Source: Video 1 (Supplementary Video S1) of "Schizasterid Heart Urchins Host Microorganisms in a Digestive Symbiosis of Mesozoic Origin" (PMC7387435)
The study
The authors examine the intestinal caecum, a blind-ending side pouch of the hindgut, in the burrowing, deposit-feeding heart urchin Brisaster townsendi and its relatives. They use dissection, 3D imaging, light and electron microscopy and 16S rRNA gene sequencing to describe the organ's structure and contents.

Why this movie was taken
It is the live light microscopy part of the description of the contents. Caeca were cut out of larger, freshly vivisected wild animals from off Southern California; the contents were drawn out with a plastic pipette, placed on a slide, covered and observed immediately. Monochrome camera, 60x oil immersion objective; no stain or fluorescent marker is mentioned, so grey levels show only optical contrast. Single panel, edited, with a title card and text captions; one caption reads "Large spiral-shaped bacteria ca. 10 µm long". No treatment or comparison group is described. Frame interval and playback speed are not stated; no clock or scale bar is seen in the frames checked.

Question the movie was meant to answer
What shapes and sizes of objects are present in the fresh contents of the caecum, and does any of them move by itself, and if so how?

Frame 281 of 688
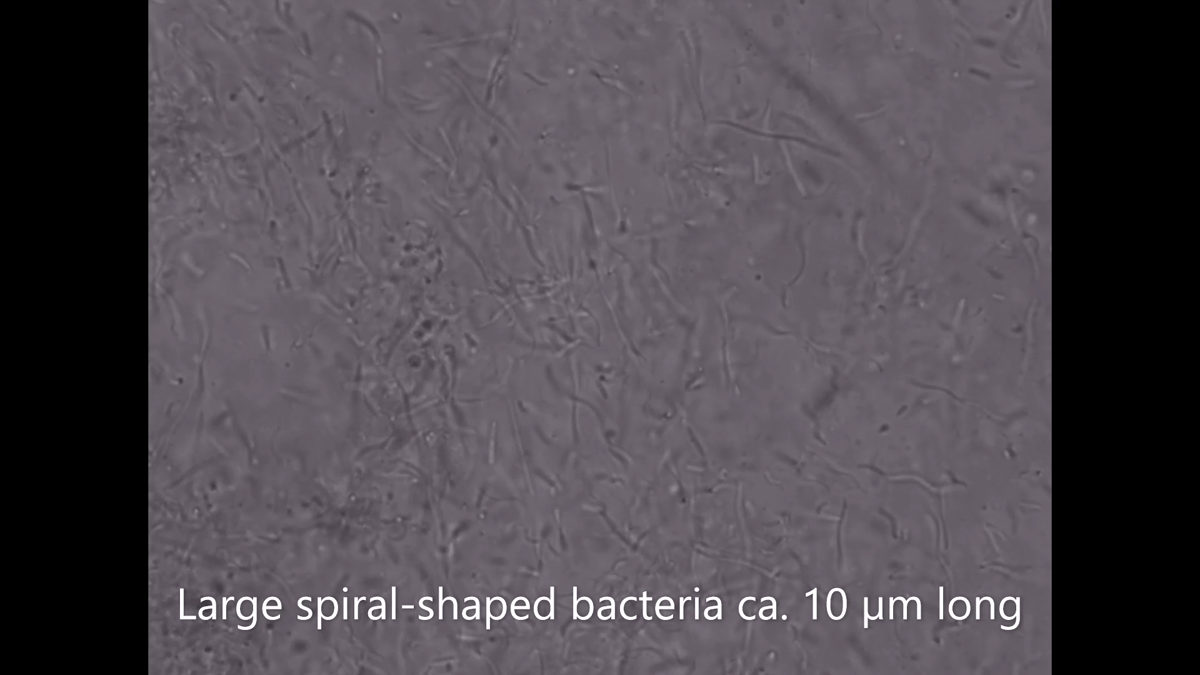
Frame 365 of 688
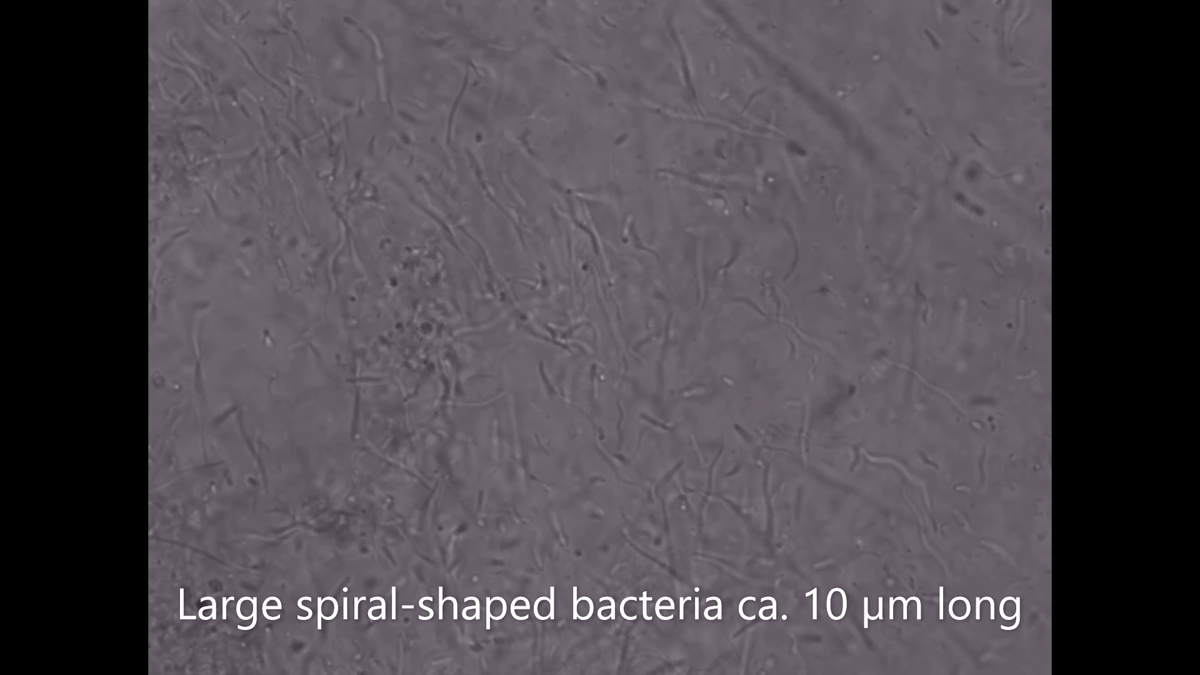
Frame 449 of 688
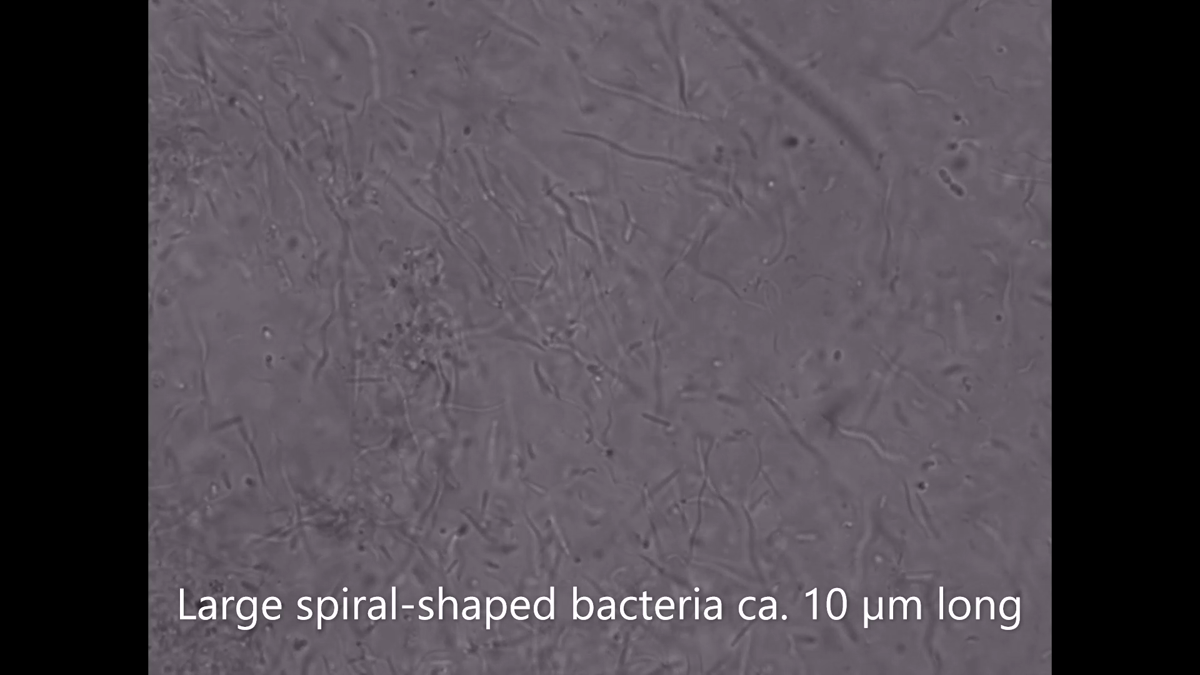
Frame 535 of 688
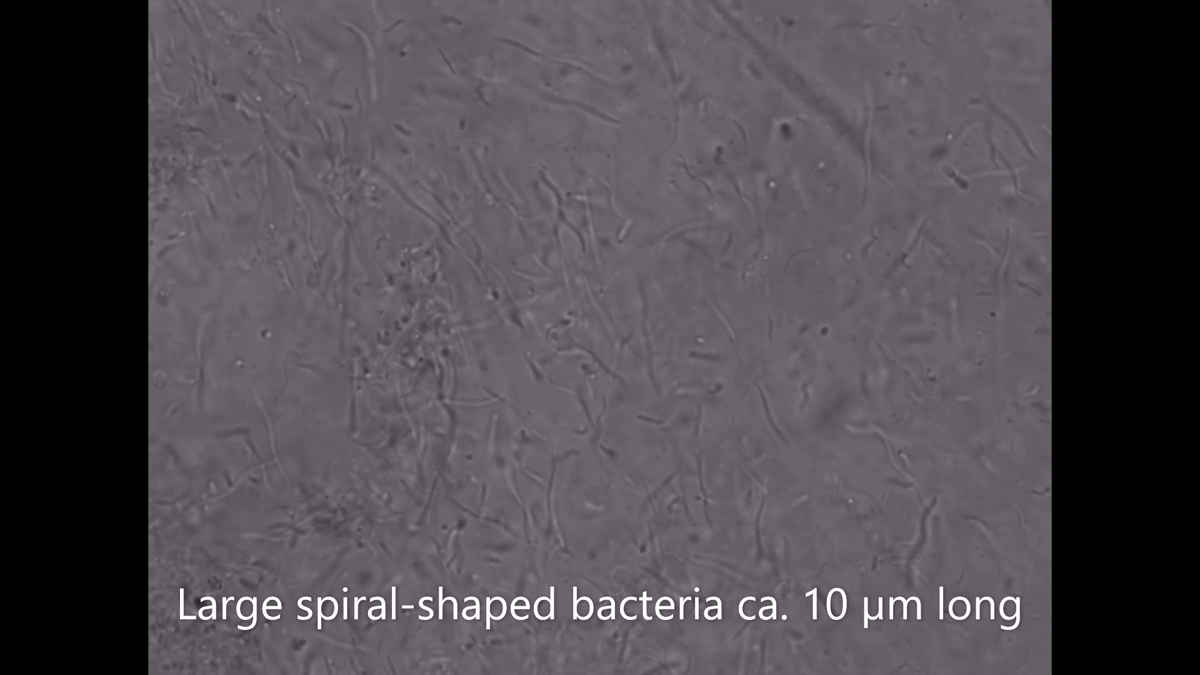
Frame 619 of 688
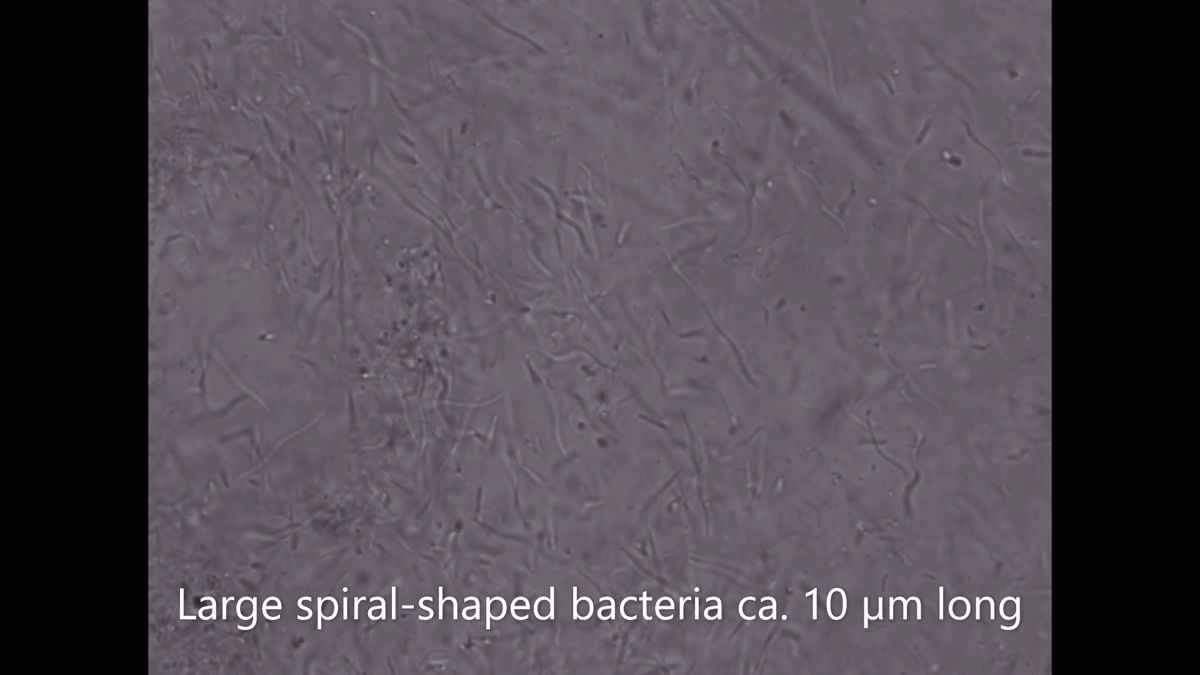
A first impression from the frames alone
A thick wavy cell advances along its length, then backs out the same way without turning round. Seen: the lower end of a thick wavy cell extends farther into the open fluid from 392 to about 449. It withdraws at 468 and 487 and is absent from its place by 506. The bright granule and hinged pair nearby keep their places, so refocusing or a frame shift is unlikely. Inference: this looks like a swimming reversal, which the notes did not record. Established knowledge: many spirochetes and spirilla reverse by switching flagellar rotation. A steady drift in one direction would not give an out-and-back path. The weak points are the coarse sampling, identity across the gaps, and a second similar cell or a tilt out of focus.

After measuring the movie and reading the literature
One wavy gut bacterium slides forward, then backs
In fluid from a heart urchin's gut pouch, one wavy bacterium slid a short way along its own length and then backed up without turning while the bends of its body drifted the opposite way each time, as spirochetes elsewhere are known to do.

The caecum of this heart urchin is packed with wavy bacteria that the authors call motile spirochetes. The question is whether one of them reverses without turning round. One cell does, once, over a shorter and less clean interval than first described. Among ten other long motion streaks I found no clear second case and one ambiguous one.

What speaks against the first reading comes first. From 392 to 415 there is no steady advance. Between 415 and 419 the dark lower half appears at once while the upper end does not advance: a change of visibility, not swimming. After 475 a second wavy outline lies alongside, and the last section fades between 489 and 495, so the empty place at 505 is not withdrawal alone. The turnaround coincides with a codec refresh, and one step there makes up about half of the return to 471.

What remains is this. From 419 to 451 both ends of the cell move down by about 20 pixels, a fifth of its visible length, with a pause in between. From 453 to 471 the lower end backs up along the same line; the upper end could not be followed then. Both trends hold when the refresh pictures are left out. Fixed features moved 1-4 pixels without this path, a bright granule moved slightly the opposite way, and the field neither shifted nor lost focus.

The body bends give the most informative evidence. They drift up while the cell goes down, then down while it backs up. Two earlier tracings were borderline or spoiled by tracing errors; a fixed-band test gave opposite slopes in the two phases, with 11 and 7 pictures. This fits a reversed propulsive wave. The cause is not shown: flagella are invisible, the frame rate is unknown, and faster rotation could be aliased.

The best explanation is an ordinary swimming reversal of a spirochete-like cell. Focus change explains the beginning and end of the claimed interval but not the middle. Passive flow and a two-cell swap are unlikely for 419-471.

The source paper calls the cells motile and shows stills; in the passages and figures I opened it neither describes nor plots reversal. The behaviour is well known: spirochetes swim back and forth by synchronised motor reversal, and Leptospira reverse more often with one end in gel. What is left as new is one example in a new host, without time or scale. It is real in part, and of low novelty.

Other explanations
A. Focus, tilt or roll. For: abrupt appearance at 415-419 without upper-end advance, fading at 489-495. Against in 419-471: sharp dark tip while moving, both ends shift in the advance, bends move. Explains everything: 0.1; contributes at both ends of the interval: 0.85.
B. Two cells swapped. For: second outline from 475. Against: one continuous outline in the distinct pictures 419-471. For 419-471: 0.05; for what is seen after 489: 0.5.
C. Passive push by flow or a neighbour. For: crowded neighbours move, many streaks drift. Against: granule, spot and oval lack this path, though some may be attached; bends would not be expected to drift against travel. 0.07.
D. Codec artefact. For: refresh at 421, 451, 481, with 15-16% still blocks against about 40% usually, and half of the 385-to-358 return is the single 451-453 step. Against: trends remain without refresh pictures. Sole cause 0.03; distorts timing and size, likely.

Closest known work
Nearest: PMC7434897 (opened, passages): Leptospira reverse more often when one cell end is in gel, with back-and-forth movement. Same: axial back-and-forth, here beside a dense clump. Differs: genus, gel border, 4 ms tracking of 20-24 cells. PMC7225975 (opened, passages): review; spirochete swimming involves back-and-forth motion through synchronised motor reversal, and wave propagation gives thrust. Same: the mechanism inferred here; differs: cultured, mainly pathogenic species. PMC7387435 (source, opened): the same cells, says only motile. PMC11656744 (sponge spirochete, search result only, not opened). My few searches found no account of reversal in echinoderm gut spirochetes. Left as new: one example in this host.

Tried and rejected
Sinusoid phase fit and automatic bend detector: tracing slipped; not used. A check path values with mis-traces dropped by hand gave mixed significance, so the wave test was rerun with a fixed band and lag correlation. Tip template lost the cell outside 427-453 and the hinged pair failed as a control. First registration run failed, redone in a check. Extension in the same place at 341-397 was seen but not measured, and identity with the later cell is not established. The clump-edge probing idea was dropped: one cell, no comparison. Streak check for other reversals: 0 clear of 10, 1 ambiguous.

